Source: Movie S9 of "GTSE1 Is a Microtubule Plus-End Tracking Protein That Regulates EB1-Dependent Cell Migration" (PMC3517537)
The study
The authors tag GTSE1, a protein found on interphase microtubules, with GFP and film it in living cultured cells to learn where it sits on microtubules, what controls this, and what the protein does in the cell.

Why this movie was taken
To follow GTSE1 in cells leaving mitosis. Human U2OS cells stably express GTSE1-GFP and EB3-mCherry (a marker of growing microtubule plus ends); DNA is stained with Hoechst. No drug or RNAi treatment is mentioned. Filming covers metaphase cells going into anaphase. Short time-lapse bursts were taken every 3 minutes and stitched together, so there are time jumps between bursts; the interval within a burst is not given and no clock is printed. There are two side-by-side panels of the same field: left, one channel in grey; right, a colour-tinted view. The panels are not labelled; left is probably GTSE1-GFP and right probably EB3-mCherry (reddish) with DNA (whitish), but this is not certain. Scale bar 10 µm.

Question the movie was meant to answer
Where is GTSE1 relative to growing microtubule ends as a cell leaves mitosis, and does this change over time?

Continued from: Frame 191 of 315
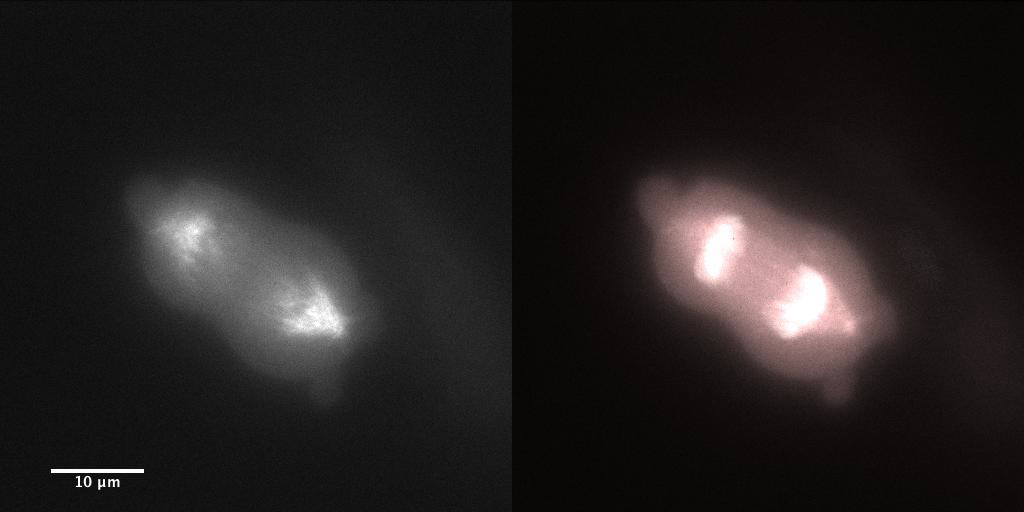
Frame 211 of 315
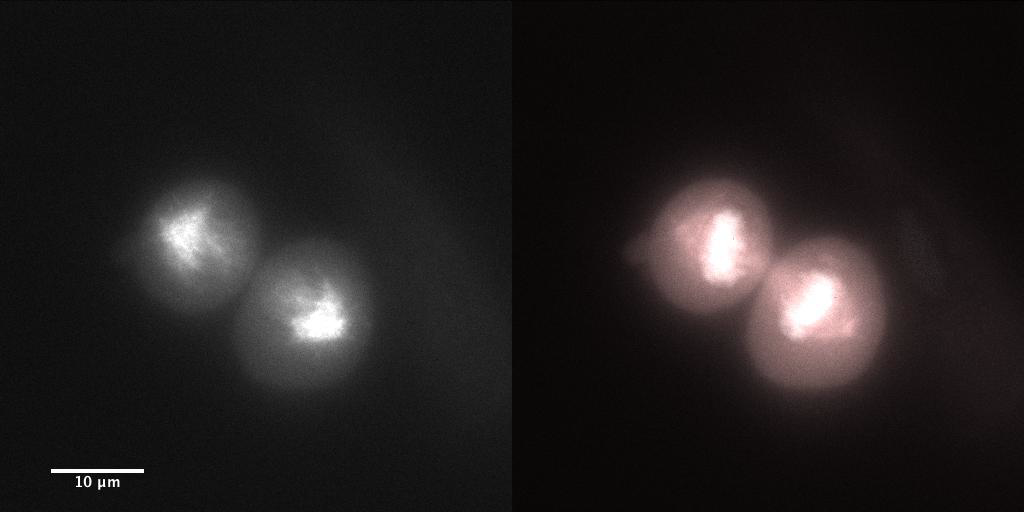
The cell has nearly finished furrow ingression: two rounded daughters, each with one chromosome set, now meet at a narrow contact. The furrow barely changed within the burst, then closed across one jump, probably a gap of about 3 minutes, as expected of a constricting actomyosin ring. A thin cytoplasmic bridge probably remains, since abscission usually comes much later. The far-pole bleb retracted during the burst and most other blebs are gone after the jump, consistent with the polar cortex re-forming and pressure easing.

The chromosome sets lie slightly farther apart, about 11.5 µm, while the near set is closer to its now blurrier EB3 focus, perhaps partly through tilt.

GTSE1 rises further at both poles, and its streaks now splay around the chromosomes toward the furrow side. This fits stronger binding to reorganizing microtubules as mitotic phosphorylation presumably keeps falling. GTSE1 shows no clear peak at the contact, arguing against strong midzone recruitment. Through the burst its moving features again run outward from the neighbour-side pole and coincide with EB3's at both poles. This strengthens the case that part of the GTSE1 follows growing ends, though single comets stay unresolved in the crowded asters.

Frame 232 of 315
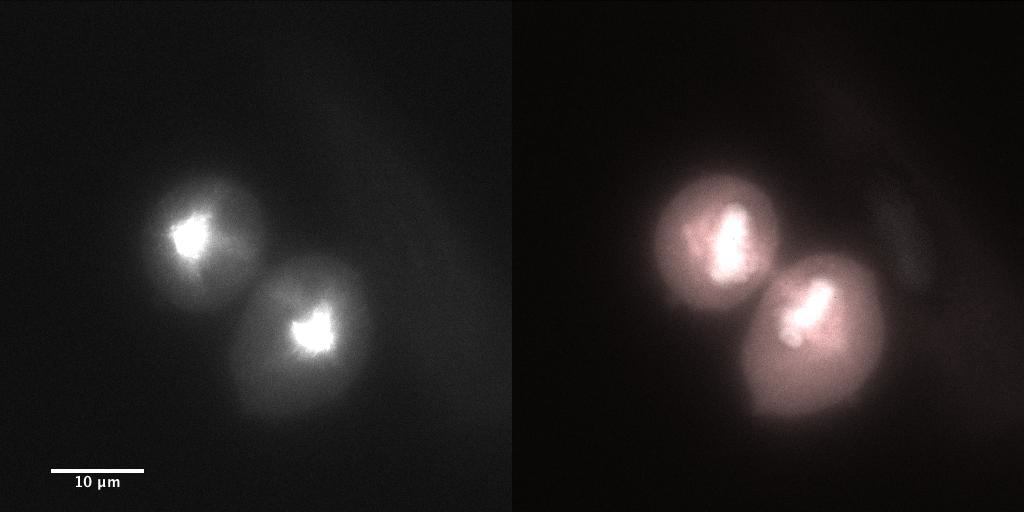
The two daughters are settling into telophase: their chromosome sets stay about 11-12 µm apart and the GTSE1-rich poles about 17 µm apart, so anaphase elongation has largely stopped.

Early in the burst the neighbour-side daughter balloons out a bleb about 5 µm wide on its flank, within a few frames. It then persists, and after the late jump, probably a 3-minute gap, only a pointed bulge remains. I spoke too soon when I suggested that pressure was easing. The bleb holds dim, diffuse GTSE1 and EB3 signal, which fits cytoplasm pushed under detached membrane without microtubules.

During the burst GTSE1 features move outward most clearly in the far daughter, and GTSE1 and EB3 flicker together in both, as expected if GTSE1 rides growing ends. Across the gap, GTSE1's splayed streaks give way to a compact, very bright cluster on the pole side of each chromosome set, with a faint arm toward the contact in the far daughter. GTSE1 probably binds the microtubules around each centrosome more strongly as CDK1 marks disappear, although focus changes too. EB3 shows only haze there, and saturation hides GTSE1 movement within the clusters.

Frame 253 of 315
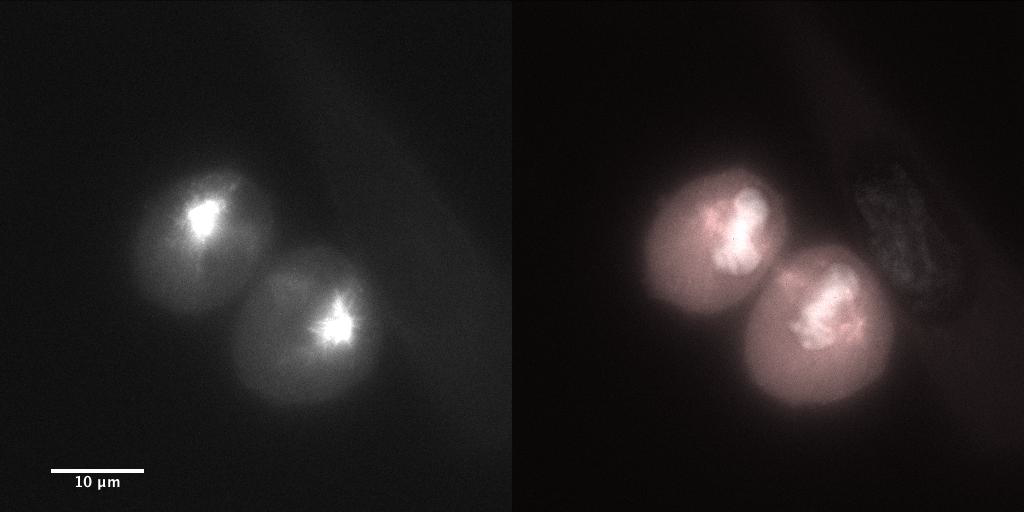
The daughters are now in late telophase, each with GTSE1-decorated microtubules radiating from the pole side of its chromosomes. The system's layout holds nearly steady through the burst, while short GTSE1 rays flicker at the edges of the bright clusters, together with EB3 there. In the neighbour-side daughter these features tend to move outward, consistent with GTSE1 on growing ends. Across the late jump, probably another 3-minute gap, GTSE1's compact clusters become smaller, spiky asters with short rays, and one longer ray in the far daughter runs toward the cortex. This looks like centrosomal arrays beginning to rebuild an interphase-like network, with GTSE1 bound along or at the ends of their microtubules. The neighbour's nucleus sharpens at the same jump, so a lower focal plane reveals some of this detail.

EB3 now forms a mottled patch over each GTSE1 aster, so its earlier haze was probably at least partly focal. Small GTSE1 specks beside the far aster could be growing ends, but a single frame after the jump cannot show them moving.

The chromosomes look broader and less dense, perhaps early decondensation, though focus and lower saturation contribute. The neighbour-side daughter's pointed bulge is gone and its outline rounded, consistent with bleb retraction.

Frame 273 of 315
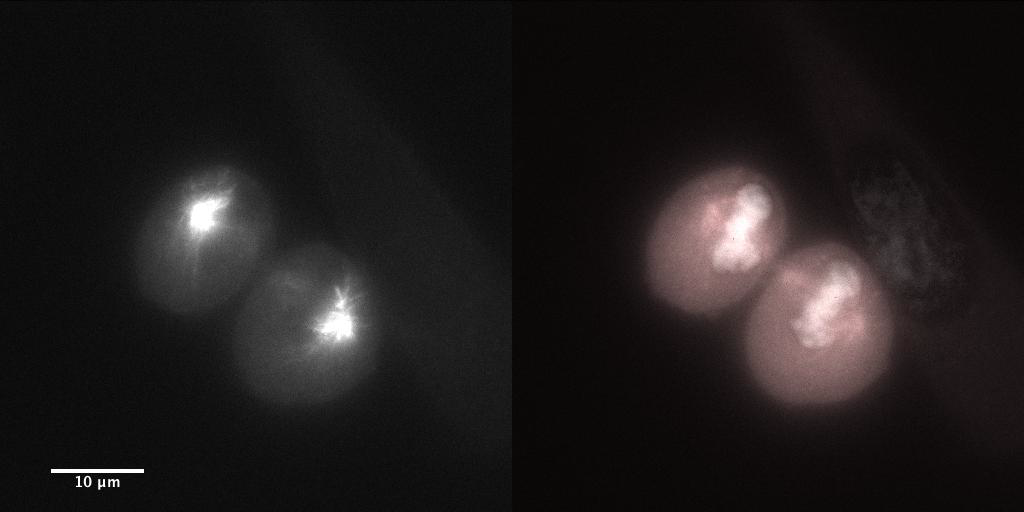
The daughters keep growing microtubules out of their centrosomal arrays while their chromosome sets stay in place, about 13 µm apart. In the far daughter, GTSE1 marks a ray reaching into the chromosome-free cytoplasm. Brighter GTSE1 segments run outward along it, one by about 2 µm in a dozen frames, while its visible tip only wavers. In the neighbour-side daughter, short rays at the aster edge lengthen and separate, ending the burst as a forked group. No time gap interrupts this interval, so these changes come from microtubule turnover within a single burst.

EB3 spots move outward along the same far-daughter ray, showing best near its outer end, while GTSE1 is strongest along the inner shaft. Around both asters the two proteins' moving features coincide (correlation about 0.35 at the same moment, none when the frames are offset by a few) and both drift away from the centre. This is the strongest evidence so far that GTSE1 follows growing plus ends after anaphase. The continuous shaft, brightest away from the EB3-rich end, suggests that some GTSE1 also sits along the lattice or on bundled microtubules. Light from GTSE1 leaking into the EB3 view could raise the match, but would not make GTSE1 itself move outward.

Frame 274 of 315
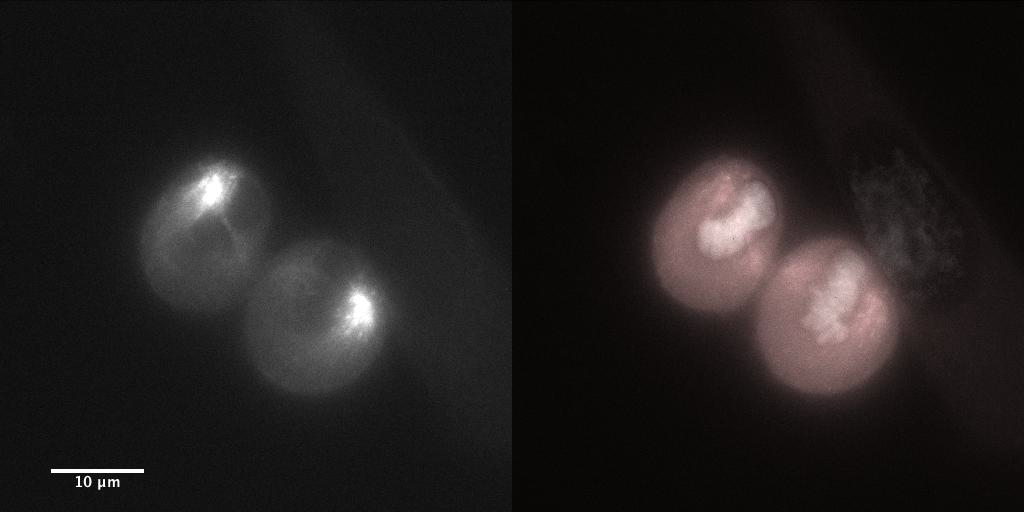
The daughters have rearranged their centrosomal microtubule arrays across another probable 3-minute gap. GTSE1's clusters now sit about 20-21 µm apart, up from about 19 µm, each nearer the outer cortex. The far daughter's chromosome set has swung oblique and bent, and the sets lie about 14-15 µm apart. EB3's patches shift with GTSE1, so the arrays probably moved, perhaps pulled by cortical motors or carried as the daughters rolled. Tilt may contribute.

GTSE1 also spreads as a broad, streaked haze along one flank of each daughter. In the far daughter, a thin curved fibre runs past the chromosomes toward the contact, without a clear matching EB3 line. This supports some GTSE1 on microtubule lattices or bundles as well as at growing ends, although focus makes it unclear whether the arrays truly extended, and one frame cannot show GTSE1 moving.

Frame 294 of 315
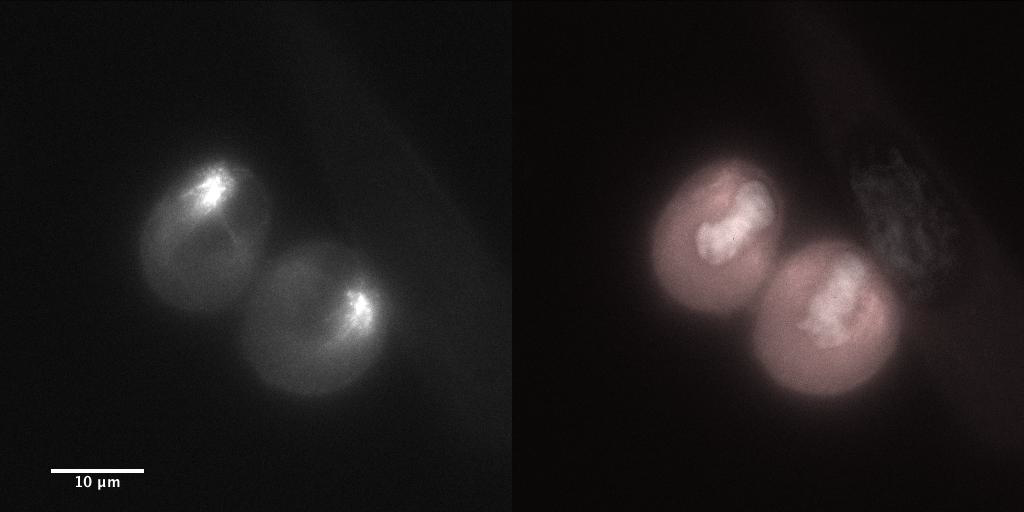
The daughters hold their late-telophase arrangement through this burst: the GTSE1 clusters stay about 20-21 µm apart, and the chromosome sets neither swing nor separate further. The array movement in the last note therefore does not continue at a visible rate, although the burst may be too short to show slow motion.

The microtubules themselves keep remodelling. Fine GTSE1 rays flicker around both cores. In the neighbour-side daughter, one ray reaches farther into the cytoplasm late in the burst, then becomes less distinct, as growth and shrinkage or a focus shift could produce. In the far daughter, the fibre running across the bend between two chromosome lobes persists, fluctuating in brightness. A persistent line favours GTSE1 along a lattice or bundle over a single passing comet.

GTSE1's flicker still coincides with EB3's around both cores, but this time it shows no clear net outward movement, although EB3's does. So this burst supports continued sharing of microtubules by the two proteins more than it shows GTSE1 riding their ends. GTSE1 remains low over the chromosome lobes, consistent with continued exclusion from chromatin, while its gradual dimming is probably bleaching.

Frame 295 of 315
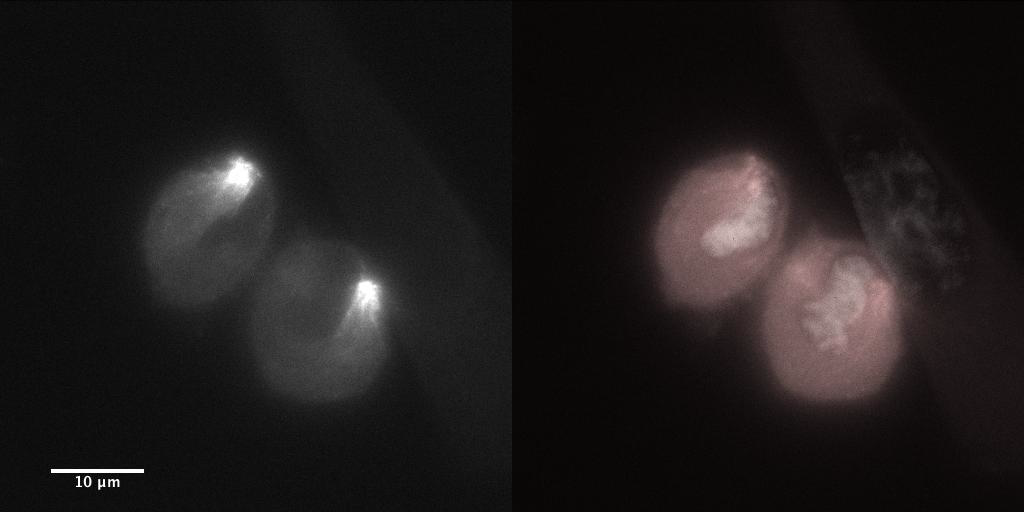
Across another probable 3-minute gap, the daughters have moved their centrosomal arrays sideways along the cortex. Both GTSE1 clusters shift toward the same flank, by roughly 3 µm in the far daughter and 1.5-2 µm in the other, so their spacing falls from about 20-21 to 19 µm. The cell bodies shift less, so drift alone does not explain it; daughter rolling or cortical dynein pulling on microtubules could. The outward move I noted at frame 274 was therefore not a steady separation.

GTSE1 now forms a tight, saturated cap in each daughter, with streaks fanning into the chromosome-free cytoplasm along the outer flank. EB3 brightens at both caps, supporting GTSE1 on centrosomal microtubules. The far daughter's fibre across the chromosome bend is gone, but the neighbour's nucleus sharpens too, so a focus change may hide it.

The neighbour-side chromosomes look more mottled, perhaps decondensing. A single frame after the gap cannot show whether GTSE1 in these fans moves with EB3.

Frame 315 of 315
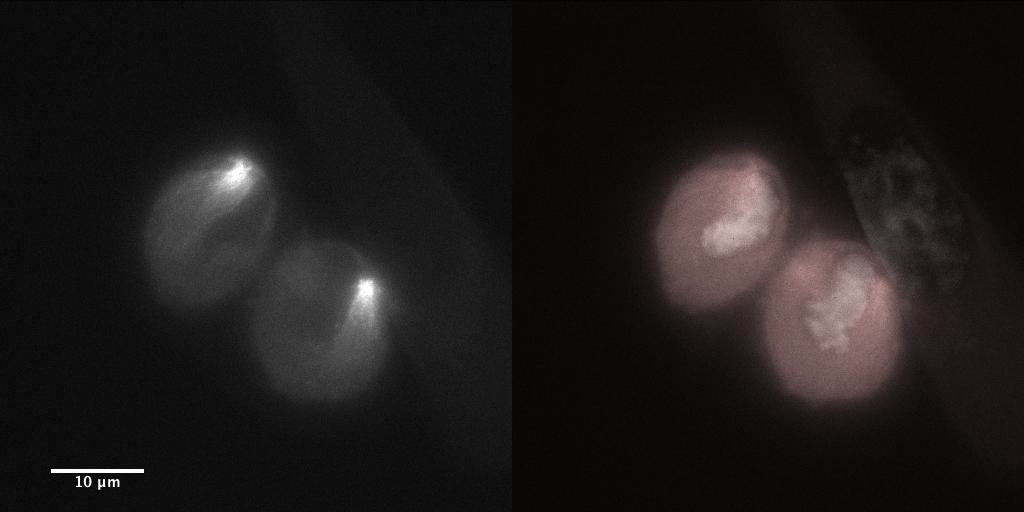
The daughters hold their late-telophase arrangement through this last burst. The GTSE1 caps stay about 19 µm apart, so the sideways movement in the last note does not continue at a visible rate. Within each fan, fine GTSE1 streaks fluctuate without lasting extension, as microtubule turnover around a stable centrosomal array would produce. These fluctuations coincide with EB3's, strongly in the far daughter and weakly in the other, with a tendency to move out from the caps, so some GTSE1 is probably at growing ends. A thin GTSE1 line from the neighbour-side cap persists along the cortex beside the chromosomes, favouring a decorated microtubule or bundle over one passing comet. The caps' saturated cores shrink gradually, more likely through bleaching than GTSE1 release.

Chromatin still excludes GTSE1, and the DNA shows no clear further decondensation within the burst.

Over the whole movie, GTSE1 goes from mostly dispersed in metaphase to concentrated on microtubule arrays from anaphase onward. Its moving features show no outward drift and little match to EB3 in metaphase, then both from anaphase. That supports plus-end tracking resuming at mitotic exit, with some lattice binding besides, although single comets stay hard to follow. The timing fits relief from mitotic phosphorylation, which the movie does not test.

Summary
The movie is 15 bursts of 21 frames, so 3-minute spacing gives roughly 42 minutes in all. For about 20 minutes (frames 1-147) the U2OS cell holds a metaphase spindle: EB3 marks its poles, while GTSE1 stays mostly dispersed, with a modest rise over the half-spindles. By frame 149 (about 21 minutes) sister chromatids have separated, and GTSE1 forms streaks near the poles. Anaphase proceeds with probable spindle elongation. A furrow and polar blebs appear by frame 191 (about 27 minutes), and two daughters meet at a narrow contact by frame 211 (about 30 minutes). GTSE1 then concentrates into bright polar clusters (frame 232), which look like spiky asters at frame 253 (about 36 minutes) and end as caps with long fans (frame 315).

In other work, anaphase cyclin B destruction lowers CDK1 activity and phosphatases remove mitotic phosphates. That would explain GTSE1's growing microtubule association, but this movie does not test it. The modest metaphase enrichment fits reports that clathrin recruits GTSE1 to the spindle [PMC7875487]. Bleaching and focus changes limit intensity comparisons between bursts.

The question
Largely answered at the level of the population, not of single ends. In metaphase GTSE1 is mostly dispersed, even when EB3 forms sharp pole foci (frames 84, 105); its small fluctuations do not drift away from the poles and barely match EB3's (correlation 0.02-0.07), although EB3's own do drift outward. After anaphase onset GTSE1 forms streaks near EB3-marked poles (149, 169) and then radiating arrays (253-315). From frame 169 its fluctuations drift outward from the centrosomal arrays, though not clearly at both poles in every burst, and coincide with EB3's at the same moment (0.15-0.34). This pattern is expected if GTSE1 resumes following growing plus ends at mitotic exit, and it mirrors the companion movie of mitotic entry, where the same match falls from about 0.35 to 0.02. It is clearest at frames 253-273, where both proteins run outward along one ray.

Limits remain. Single comets can rarely be followed, leakage of GTSE1 light into the EB3 view could inflate the match (though not GTSE1's own outward movement), and persistent GTSE1 fibres (274-294) suggest some lattice or bundle binding too. Loss of tracking in mitosis may also depend on the system: tagged endogenous GTSE1 in HeLa cells was reported to track plus ends throughout mitosis [PMC7875487].

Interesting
1. GTSE1's microtubule association appears to build over at least 12 minutes after anaphase onset (149-232) instead of switching at once: its peak brightness relative to the cell's median rises stepwise from about 1.6 in metaphase to 2.1, 2.8, 3.4 and 3.9 in successive bursts, before saturation hides any further rise. Several phosphosites might be cleared at different rates. Moderate confidence, because focus and cell shape change between bursts. Test: confocal time-lapse with a tubulin reference and phosphosite mutants.

2. GTSE1 shows no clear midzone enrichment (169-211), although other dividing cells have dense microtubules there. Midzone kinases such as Aurora B might keep it off, or bundling proteins might compete. Moderate confidence; no tubulin label shows the midzone here. Test: tubulin co-imaging, then acute Aurora B inhibition after anaphase onset.

3. Both daughters' centrosomal arrays move in telophase, first outward (274), then sideways toward the same flank (295), without visible motion within the bursts. In other mammalian cells, centrioles become highly mobile during cytokinesis and often travel along the nuclear envelope [PMC2893098]. Cortical dynein could pull the arrays, perhaps repositioning centrosomes for interphase, or the daughters could roll. Low to moderate confidence. Test: 3D imaging with centrosome and cortical markers, with and without dynein inhibition.

